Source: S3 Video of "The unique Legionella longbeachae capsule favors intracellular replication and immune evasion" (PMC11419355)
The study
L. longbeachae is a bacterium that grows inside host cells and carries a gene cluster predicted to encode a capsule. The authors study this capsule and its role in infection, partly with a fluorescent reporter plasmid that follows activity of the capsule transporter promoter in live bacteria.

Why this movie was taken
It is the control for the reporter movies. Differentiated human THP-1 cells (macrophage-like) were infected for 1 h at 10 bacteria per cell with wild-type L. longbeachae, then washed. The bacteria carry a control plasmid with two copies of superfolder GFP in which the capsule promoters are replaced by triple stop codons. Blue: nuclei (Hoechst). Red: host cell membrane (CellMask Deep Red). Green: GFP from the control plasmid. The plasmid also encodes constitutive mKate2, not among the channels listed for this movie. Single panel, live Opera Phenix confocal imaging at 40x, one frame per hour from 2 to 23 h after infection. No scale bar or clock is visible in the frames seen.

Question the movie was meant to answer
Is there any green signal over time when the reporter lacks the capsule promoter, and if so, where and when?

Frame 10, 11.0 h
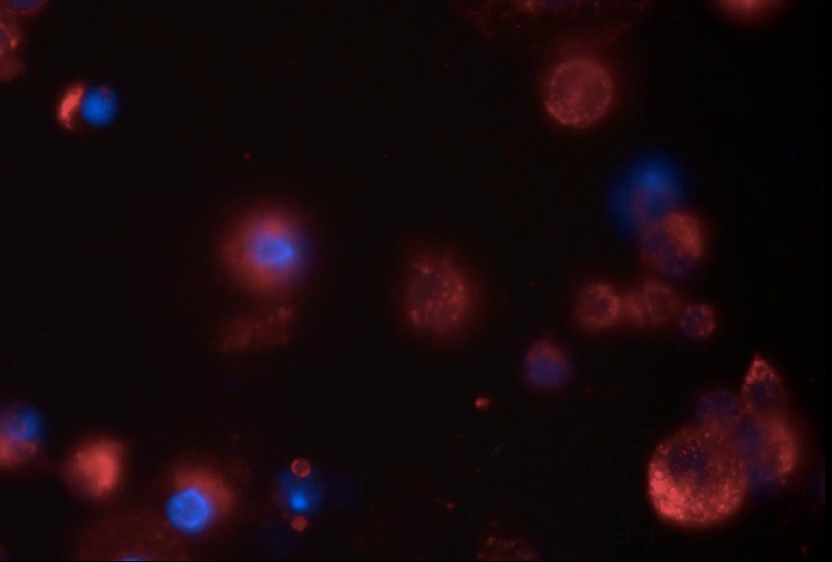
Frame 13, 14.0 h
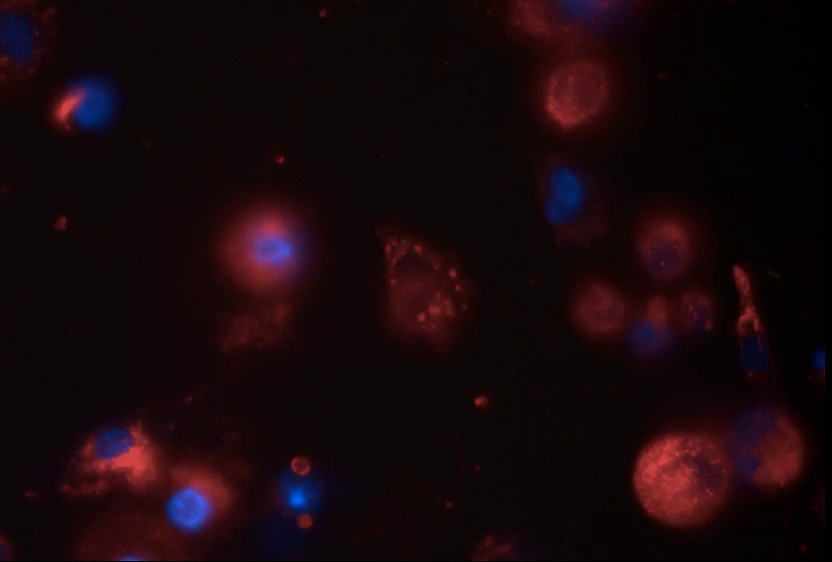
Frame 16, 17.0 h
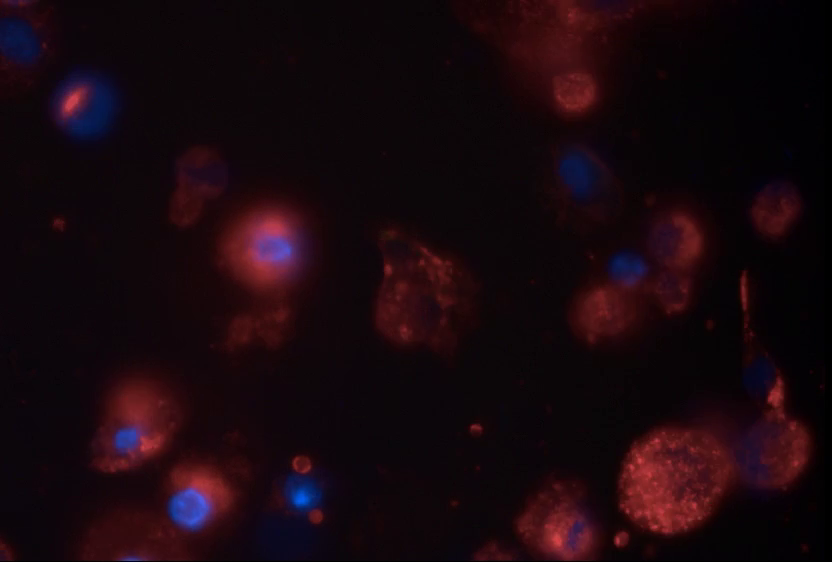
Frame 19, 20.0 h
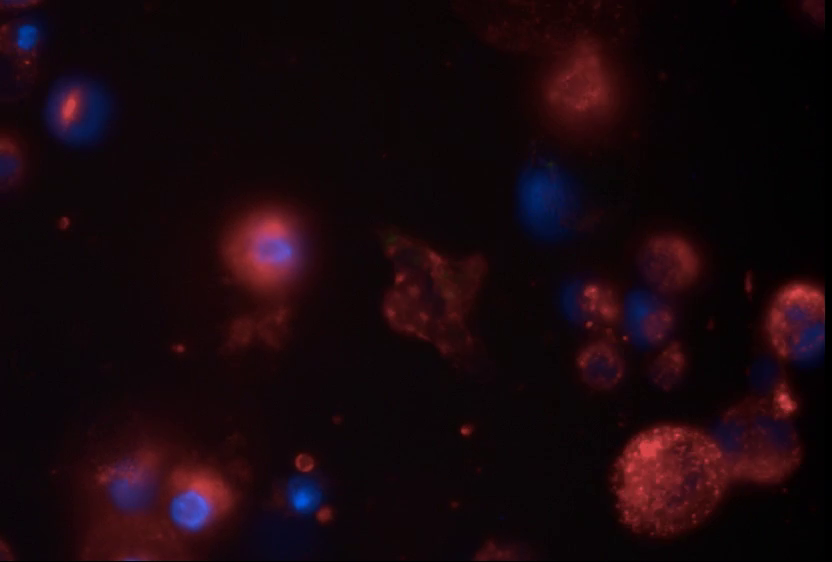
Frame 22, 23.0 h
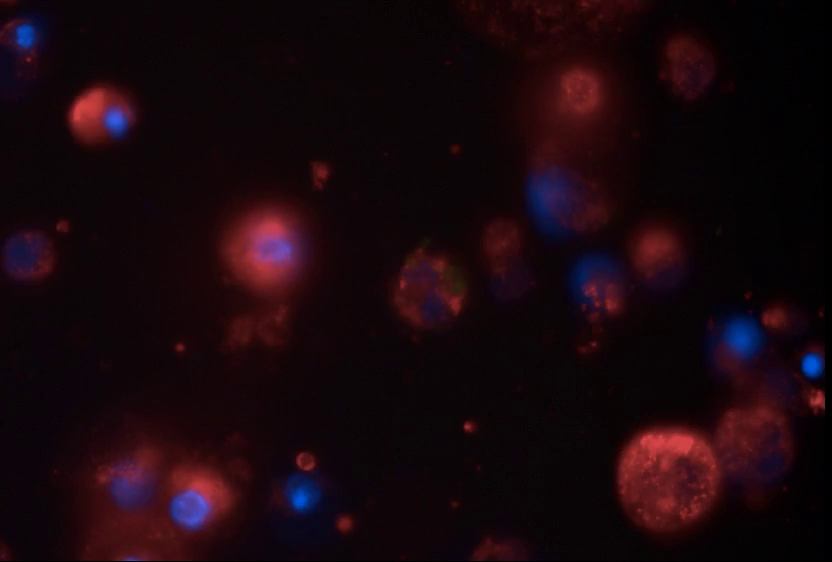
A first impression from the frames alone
A promoterless reporter leaves a lasting, strengthening sfGFP-channel signal only in the most heavily infected cell. Seen: from 16 h a faint streak lies in this cell's extension, from about 19-20 h a second patch lies inside, and both are strongest at 22-23 h and stay with the cell as it rounds. My earlier notes place both on dense mKate2-positive bacteria in the companion recording. Inference: mKate2 bleed-through or weak read-through from a two-copy plasmid would grow with bacterial crowding. A less obvious option is a cryptic promoter on the plasmid that becomes active in late-stage intracellular bacteria. Only the last would make the background depend on growth phase, which matters for reading the late frames of the real reporter.

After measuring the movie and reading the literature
Control reporter's faint green is not cell-specific
In the control without the capsule promoter, the faint green in one heavily infected macrophage is real and grows late, but bright bacteria elsewhere in the field carry a similar trace from 5 h (9 of 9 bright sightings), so it is not special to that cell; its cause is untested.

The decisive tests cannot be run from this video: a strain with mKate2 but no sfGFP, and the raw, unclipped ratio per bacterium. The cause of the green is therefore untested. What can be asked is where and when it appears.

The green is there. After removing the green contained in the red and blue display colours, the central macrophage shows a residual at its extension tip from 16 h and in a second patch by 19-21 h, strongest at 22-23 h. S4 is the same field and shows mKate2-bright bacteria at both places. The published control still shows the same cell with the same trace.

The word 'only' fails. Outside that cell, all 9 of 9 bright bacterial sightings, 4 of them at 5-8 h, carry green above masks of identical shape placed on matched background. Including dimmer sightings, 17 of 18 testable ones do, and 7 could not be tested. Some are the same bacterium seen twice.

Evidence is split on timing. Outside the cell, green follows mKate2 brightness (rho 0.60-0.77, n=25) and not time. Inside the cell, green rises with time beyond mKate2 brightness (t=3.7 or 4.7, depending on the unmixing), and with quadratic unmixing brightness adds nothing. At matched brightness the extension is almost flat, while the patch rises from 5.9 to 9.2-9.9 after 20 h. One position over a nucleus is also greener late. Saturated mKate2 pixels rise from 11 to 647 between 16 and 23 h, so the brightness control is weakest where it matters, and this is one cell.

I favour an ordinary background that belongs to the bacteria and becomes visible when they are bright or stacked: spectral spill, autofluorescence, or weak leak at all stages. Late extra expression is less likely, at about 15%, but is not excluded. The authors told reviewers that the GFP degradation tag failed in this species and that timing cannot be resolved; stable GFP would let even a constant leak build up.

The background is small: control green/mKate2 is 0.01-0.05 against a median of 0.55 with the promoter, 19 bright blobs each, assuming equal display scaling. The paper's main contrast stands.

The paper calls the control negative and shows the trace without comment. Background from promoterless fluorescent reporters is known as 'dark noise' (PMC4038550). What is left is one control field with a trace of unknown origin.

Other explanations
1. Extra late expression (cryptic promoter or growth-phase-dependent read-through) in packed intracellular bacteria, about 15%. For: in-cell time term; patch 140-200 bin rises; greener late sightings of intermediate brightness, one position. Against: 4 of 4 bright sightings at 5-8 h already carry the trace; extension near flat at matched brightness; one cell only.
2. Display or compression artefact only, about 6%. For: a few to about 16 levels in a lossy video; crude null has a tail to 27.7. Against: 9 of 9 bright sightings beat exact-mask nulls; the published still of this cell shows it.
3. Host-cell autofluorescence, about 4%. For: one cell that rounds up at the end. Against: signal lies on bacteria, also on isolated ones.
The authors say the GFP degradation tag failed in L. longbeachae, so a constant leak would also accumulate and can imitate rival 1.

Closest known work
Nearest: PMC4038550 (opened, passages): 'dark noise' of promoterless fluorescent reporters in Bacillus subtilis and E. coli; the benchmarked empty reporters exceed autofluorescence, ascribed to spurious transcripts and reduced by an upstream terminator. Same: background from a promoterless reporter. Differs: no infection, no mKate2, other species. Left as new: only that one L. longbeachae control field shows such a trace, with cause unknown.
PMC11419355 (opened): same experiment; calls the control negative although its panel shows faint green.
PMC7917989 (opened, passages): GFP plasmid for L. bozemanae derived from a promoterless gfp vector; no promoterless background in the passages read.
PMC3108616, PMC5696353 (not opened, abstract openings only): promoter-probe and insulated plasmids for infection work.
Searches: checks.

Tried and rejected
Raw green channel: unusable, red and blue display colours contain green. Global unmixing: rings and false residuals on bright cells, replaced by local fits. mKate2 from the green difference: replaced by the red difference. Hand-picked crops as a count: dropped for all sightings with exact-mask nulls. Reporter movie as a spill test: all 19 bright bacteria there are strongly green, so it cannot show the mKate2-only level. 'Green follows brightness, not time' as a general claim: withdrawn, since it holds outside the cell but not inside it.

